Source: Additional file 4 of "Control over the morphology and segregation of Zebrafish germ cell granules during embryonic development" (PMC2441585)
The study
Zebrafish primordial germ cells contain granules of germ-cell-specific proteins and RNAs. The authors follow the size, position and inheritance of these granules in live embryos during the first day of development, and test what the cytoskeleton, a motor protein and a granule protein do in this.

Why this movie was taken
It is part of the description of granules and microtubules in germ cells during cell division, in live embryos at 10 hours post fertilization with no drug or knockdown stated. Injected RNAs drive expression in the germ cells: Clip170-GFP (green) labels microtubules, and Vasa-dsRed (red) labels the germ cell granules. There is no separate marker for chromatin, nuclear envelope or plasma membrane. Single two-colour merged panel; the printed clock runs from 0 to 560 s over 57 frames, about 10 s apart. No scale bar is given, and whether it is epifluorescence or confocal is not stated for this movie.

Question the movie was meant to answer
Where are the granules relative to the microtubules while a germ cell divides, and do they move, and if so how?

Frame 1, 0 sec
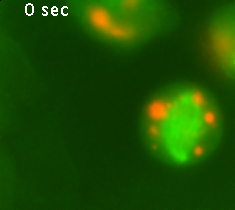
A zebrafish primordial germ cell is in mitosis, with its germ cell granules lying around the spindle. These granules, marked by Vasa-dsRed, are membraneless assemblies of RNA and protein that support germline fate. In interphase germ cells they typically sit around the nucleus, and the neighbouring germ cell, with its granules strung along a curve, may show that arrangement. When the nuclear envelope breaks down that anchorage should be lost, so each daughter's share could depend on where the granules drift or are carried. Clip170-GFP reports the microtubules; CLIP-170 favours growing plus ends, but when overexpressed it can coat whole filaments, as the broad labelling here suggests.

The cell has rounded up, and its microtubules form a dense spindle tapering to two opposite poles, with no furrow. That fits a stage before anaphase, probably around metaphase, though without a chromatin marker this is a guess. The distinct granules, one large and several small, lie mostly in the cytoplasm flanking the spindle, some touching its edge. Crowding by the dense spindle could keep them out, or they could be bound to microtubules at its margin. One frame cannot separate these; the coming movement, directed along microtubules or random, should help.

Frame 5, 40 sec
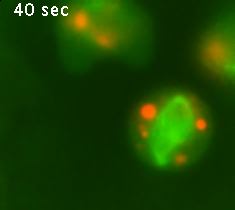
The cell is still before anaphase: the bipolar spindle persists at roughly the same length, with no furrow. The spindle has turned by about ten degrees within the cell outline, nearly all of it in the first twenty seconds. The granule beside the lower pole swings with that pole, and the large one shifts slightly the same way, so they show no run along the spindle toward either pole. Shared rotation of spindle and cytoplasm, or rolling of the whole rounded cell, explains this more simply than motor transport, but loose tethering to microtubules would look similar. The granules beside the two poles blur, probably by tilting out of focus rather than dissolving.

The granules still flank the spindle, keeping exclusion plausible. The neighbouring germ cell, by contrast, changes shape and pushes out rounded, granule-free lobes. These are probably blebs, which migrating zebrafish germ cells are known to use, while its granules stay deeper in the cell body.

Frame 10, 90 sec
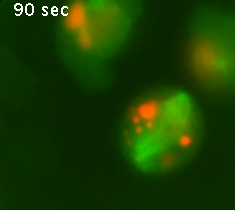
The dividing germ cell is probably entering anaphase. Its spindle lengthens fairly steadily by about a fifth, and by 90 sec Clip170-GFP is weaker across the middle and stronger toward the poles. Sliding of overlapping microtubules or pulling on the poles could lengthen it, while shortening of kinetochore fibres could concentrate signal near the poles. Without marked chromosomes, and with the spindle possibly tilting into focus, this remains provisional; no furrow has formed.

The spindle also turns by roughly another ten degrees. The granules shift broadly in the same sense, but the bright one on the far flank from the largest granule swings further than the spindle, arguing against rigid attachment and fitting cytoplasmic flow or loose tethering.

The largest granule becomes pointed by 70 sec, and a small granule lies separately beside it by 80 sec. Splitting of the assembly is possible, but a hidden granule coming into focus would look the same. Granules remain on both flanks, with no sustained run to a pole.

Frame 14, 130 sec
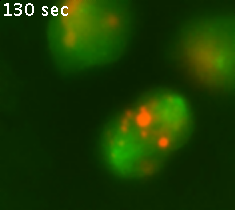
The germ cell has moved through anaphase and is probably starting cytokinesis. Clip170-GFP now lies in two masses with a much weaker zone between them, and after 110 sec the round cell becomes an oval along the spindle axis. A slight flattening at its equator by 130 sec may be the first furrow ingression. The whole axis also turns again, mostly in the last ten seconds.

The largest granule and the bright one on the opposite flank close their separation by over a third, at a fairly steady rate, drawing in toward the thinning midzone rather than toward a pole. This supports exclusion by dense microtubules: as the midzone clears, granules can enter. Inward cytoplasmic flow from equatorial contraction could add to it.

A small granule seems to touch the largest one, then separates by 130 sec, so overlap explains this better than fusion. In the neighbouring germ cell, a granule now appears within a lobe, so its protrusions do not all exclude granules.

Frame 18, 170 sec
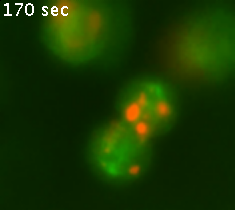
The germ cell is now in cytokinesis. A furrow deepens on both sides, and the oval becomes an hourglass, presumably through an actomyosin ring. Clip170-GFP concentrates in a bright spot near each outer pole, probably the centrosomes. Fine streaks reach from one daughter toward the neck by 160 sec, probably remaining spindle microtubules. The division axis swings back by about ten degrees by 160 sec, so most of the turn at 130 sec was a brief roll or tilt of the cell, not a lasting reorientation.

The largest granule and the bright one opposite keep approaching, slowly until 160 sec and then sharply. Both end up at the neck, just on one daughter's side, while the string of small granules stays in the other. Neither large granule runs to a pole, so the closing furrow, pushing cytoplasm and granules inward, explains this better than motor transport. Inheritance looks unequal by granule size, perhaps by chance.

By 160 sec the largest granule becomes oval as a small one beside it disappears; fusion or overlap would fit. The granules that appear or sharpen in each daughter at 170 sec probably rotated into focus, which may also exaggerate the final approach.

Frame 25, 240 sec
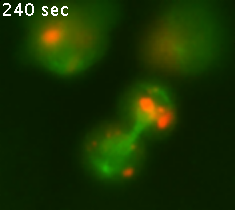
The germ cell is finishing cytokinesis. As the furrow closes, Clip170-GFP streaks that still cross a broad neck at 190 sec gather into one narrow bundle by 240 sec. The constricting ring is probably compacting the leftover spindle midzone into an intercellular bridge, with a midbody likely to follow.

The two large granules are now clearly inside one daughter, while the other keeps one medium granule and scattered small ones. This confirms the unequal inheritance, at least within the focal plane. The large pair touches from about 180 to 200 sec but stays separate, so contact alone does not fuse granules. The smaller of the two then crosses the daughter to a granule near the opposite cortex, meets it by 220 sec, and the two look like one elongated body by 240 sec: fusion or overlap.

That crossing runs sideways to the bundle, so the labelled bundle is not its track; flow as the daughter rounds up, or cell rotation, could drive it. The granules now border a darker area, possibly a re-forming nucleus, but no marker confirms this.

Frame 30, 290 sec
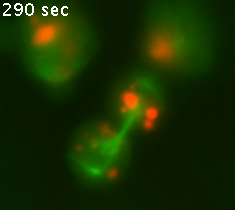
The daughters are late in cytokinesis and still joined by the intercellular bridge. The Clip170-GFP bundle stays continuous but keeps about the width it had at 240 sec, so most of its compaction was already done. It fans into a cone inside the daughter with the smaller granules, and no midbody is distinguishable. In that daughter, the polar spot looks like a line along the far cortex from 260 sec, but it already looked so at 200–210 sec before appearing compact again. Centrosomal microtubules may be spreading around a re-forming nucleus, yet this alternation, with several granules changing focus in the same step, fits tilting of an existing array better.

The elongated granule near the other daughter's cortex resolves into two touching bodies by 260 sec, still distinct at 290 sec. This favours overlap over the complete fusion I considered earlier, and contact again does not guarantee merging. The largest granule is drawn out toward the bundle at 270–280 sec and round again by 290 sec; a brief stretch or a smaller granule passing behind it would fit. It stays near its end of the bundle, and none visibly crosses the bridge. The unequal division of granules therefore persists, with no evidence of transport along the bundle.

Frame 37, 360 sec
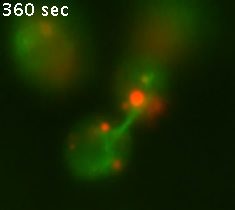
The daughters remain in late cytokinesis, joined by an intact microtubule bridge that is still being compacted, while one daughter's polar microtubules change place. In the daughter with smaller granules, the Clip170-GFP line at the far cortex broadens and dims after 330 sec, and its peak moves along the cortex, about 45 degrees nearer the bridge by 360 sec. The bridge and the granule beside its base hardly turn meanwhile, so in-plane rolling of the cell does not explain it. The centrosome may be shifting toward the bridge, as at least one usually does in other zebrafish embryo cells before abscission [PMC8933627]. Tilting could also bring another part of the array into focus. The cone at the bridge's base thins to strands that bend toward this array, so its dimming need not mean depolymerization. A medium granule beside the array moves the same way, though less.

The largest granule bulges toward the bundle at 320 sec, then rounds up by 360 sec without getting larger. As a similar bulge came and went at 270–280 sec, a partner passing behind it fits better than fusion.

In that daughter, a small granule closes on the polar Clip170-GFP spot by 340 sec and stays beside it. Minus-end-directed transport toward a centrosome could do this, but so could rotation. No granule visibly crosses the bridge, so the unequal inheritance persists.

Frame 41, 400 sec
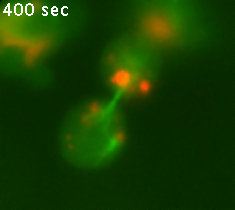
The daughters are still joined by a continuous Clip170-GFP bundle, so abscission has not occurred, and no granule visibly crosses the bridge. In the daughter with smaller granules, the polar Clip170-GFP array sharpens into a bright focus by 380 sec and goes on moving, so that by 400 sec it lies on the cell's flank, roughly 85 degrees from the bridge. The medium granule beside it travels with it through about 40 degrees. Granules on the opposite side turn about 30 degrees in the same sense and the bridge about 15, so rotation of the cell or its nucleus carries much of this. Loose tethering of the granule to the focus is still possible. The focus is probably the centrosome, although overexpressed CLIP-170 can also form patches [PMC8664194]. The whole frame, background included, brightens in the Clip170-GFP channel at 400 sec, so that step is not new microtubule assembly.

The two cells shift together, and the largest granule moves with its daughter rather than along the bundle. A small granule beside it closes in by 390 sec and touches it, but remains a distinct bump at 400 sec: contact or overlap, not yet fusion. The granule–centrosome pairing in this daughter loses support: at 370 sec the granule fades while its polar spot brightens, and both are lost from focus by 390 sec.

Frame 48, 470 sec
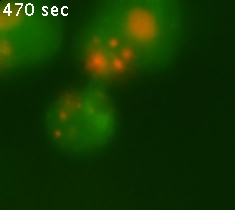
The daughters are still joined at 440 sec by a narrow, continuous Clip170-GFP bundle, so abscission has not occurred by then. At 450 sec the bundle drops to about half its brightness and doubles in width, and by 470 sec it is fainter still. Small granules change focus in the same step, but the largest granule and the other daughter's Clip170-GFP focus stay fairly sharp at 450 sec. The bundle may therefore be loosening or thinning, or may only lie at another depth; a faint band still joins the cells, so this is not abscission.

The largest granule shifts from the bundle's tip to its side by 420–440 sec, while the microtubules extend past it, arguing against firm attachment to the bundle end. The small bump on it vanishes by 410 sec; fusion remains possible, though concealment would look the same. The other bright granule shows a neighbour from 430 sec, distinct by 450 sec. It may be the earlier touching partner, which would mean those two had not fused, but it lies on the opposite side and was not followed in between.

In the sister, the granule stays beside the probable centrosome until 440 sec, drawing slightly ahead of it, then fades while the focus remains bright until 460 sec. They travelled together but evidently lie at different depths, so loose association or shared rotation fits better than tight tethering. The new plane shows only small granules there, strengthening the unequal inheritance by size.

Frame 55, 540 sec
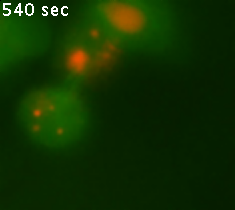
The daughters have still not separated: a dim Clip170-GFP-labelled bridge is visible at 490–500 sec and remains faintly so at 540 sec. It looks narrower at 500 than at 470 sec, so focus accounts for part of its earlier blurring. Its brightness nevertheless stays near a third of the compact bundle's at 440 sec, even at 500 sec when the largest granule is sharp again, and two faint parallel strands can be made out at 490 sec. The remnant microtubules are therefore probably loosening or thinning out, though the bridge could lie at a different depth from the granule. Both daughters drift the same way, with little change in the gap between them, as expected if they are still tethered or carried along by surrounding tissue.

The largest granule travels with its daughter and stays near its end of the bridge; no granule visibly crosses. In the sister, the sharp granules lie mainly on the side away from the Clip170-GFP focus until 500 sec, weakening the idea that the probable centrosome gathers granules in general. That focus fades from 470 sec and is lost by 510 sec, when the largest granule also blurs away for one frame, so microtubule disassembly cannot be inferred. This plane again shows only small granules in the sister, so the inheritance remains unequal by size.

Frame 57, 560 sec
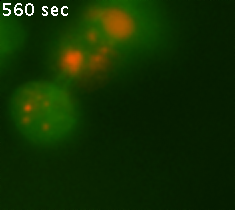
The daughters reach the end of the movie still joined, with Clip170-GFP faintly spanning the gap, so abscission has not been seen. At 560 sec the signal in the bridge looks like two weak strands instead of a compact bundle, as it has in several frames since 490 sec. The remnant microtubules may be splaying apart, but the strands could also be the edges of a hollow bridge, and they are too dim and defocused to be sure.

Both daughters drift together. In the sister, small granules on different sides also turn in the same sense around the cell's middle, fitting rotation of the cell, or of a nucleus with granules attached, better than separate motor-driven runs. In the other daughter, the two granules on the far side only blur, so whether they have merged cannot be judged. The large body close by, which rounds up by 560 sec, belongs to the adjacent germ cell.

Across the movie, granules flanked the spindle, then moved with the contracting and rotating cytoplasm. None clearly ran to a pole, and the largest ended in one daughter, within the planes imaged. Exclusion plus passive movement explains this most simply, though weak tethering remains possible, most of all for the granule that moved beside the sister's polar microtubule array.

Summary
A dividing germ cell must share its granules between two daughters after mitosis removes the nucleus around which they normally gather. At 0 sec the cell is probably near metaphase, and its Vasa-dsRed granules flank a dense Clip170-GFP spindle. The spindle lengthens by 90 sec. By 130 sec its microtubules have parted into two masses, and the two brightest granules have drawn in toward the thinning midzone. A furrow is deep by 170 sec, when these granules lie at the neck, on one daughter's side. From 190 to 240 sec the leftover midzone microtubules are compacted into a bundle, presumably by an actomyosin ring. From 330 to 400 sec one daughter's polar microtubule array moves from opposite the bridge to the cell's flank. After 440 sec the bundle is dim and broad, but it still faintly joins the daughters at 560 sec, so abscission is not seen. One daughter keeps the largest granules, while its sister shows smaller ones. Dense microtubules probably exclude granules, which otherwise move with flowing and rotating cytoplasm, though loose tethering remains possible.

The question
The movie answers this partly. Granule position is fairly clear: granules lie mostly beside the spindle, some touching its edge (0–90 sec), and later around the midzone and within the daughters, without visibly travelling along the bridge (130–400 sec). They do move. The two brightest approach each other at the equator (90–170 sec), while others shift together with the cells. None makes a clear, sustained run to a pole. One granule–centrosome pairing is brief (340–370 sec); in the other, a granule stays beside the moving polar array until 440 sec, the best hint of attachment, although part of that movement is shared rotation. The mechanism stays unproven: exclusion, flow and rotation fit best, but single-plane views, focus changes and the absence of any perturbation cannot rule out weak microtubule attachment.

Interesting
1. Granule inheritance is unequal by size (170–560 sec). Chance may decide it, or it could give the daughters different germ plasm doses. I am fairly confident for the planes imaged. The study's companion movie of another dividing germ cell also shows the largest granule mass going to one daughter, but two divisions show no rule. Volumetric imaging of many divisions, followed by tracking daughter fate, would test it.

2. Granules touch for minutes without obviously merging: a pair near the cortex is still two bodies at 290 sec, and the largest granule's bulges at 270–280 and 320–340 sec come and go without it growing. A gel-like interior or a surface barrier could prevent fusion. Confidence is moderate, because overlap in depth can mimic contact. Fast 3D imaging, photobleaching and photoconverting one partner would help.

3. In one daughter the polar microtubule array closes its angle to the bridge from about 150 to 85 degrees between 320 and 400 sec. It could be the centrosome moving toward the bridge, as other zebrafish embryo cells do before abscission [PMC8933627], or a tilt of the cell. The shift is clear; its cause is not. A centrosome marker with a membrane marker in 3D would separate these, and brief microtubule depolymerization would test whether the neighbouring granule is tethered to it.

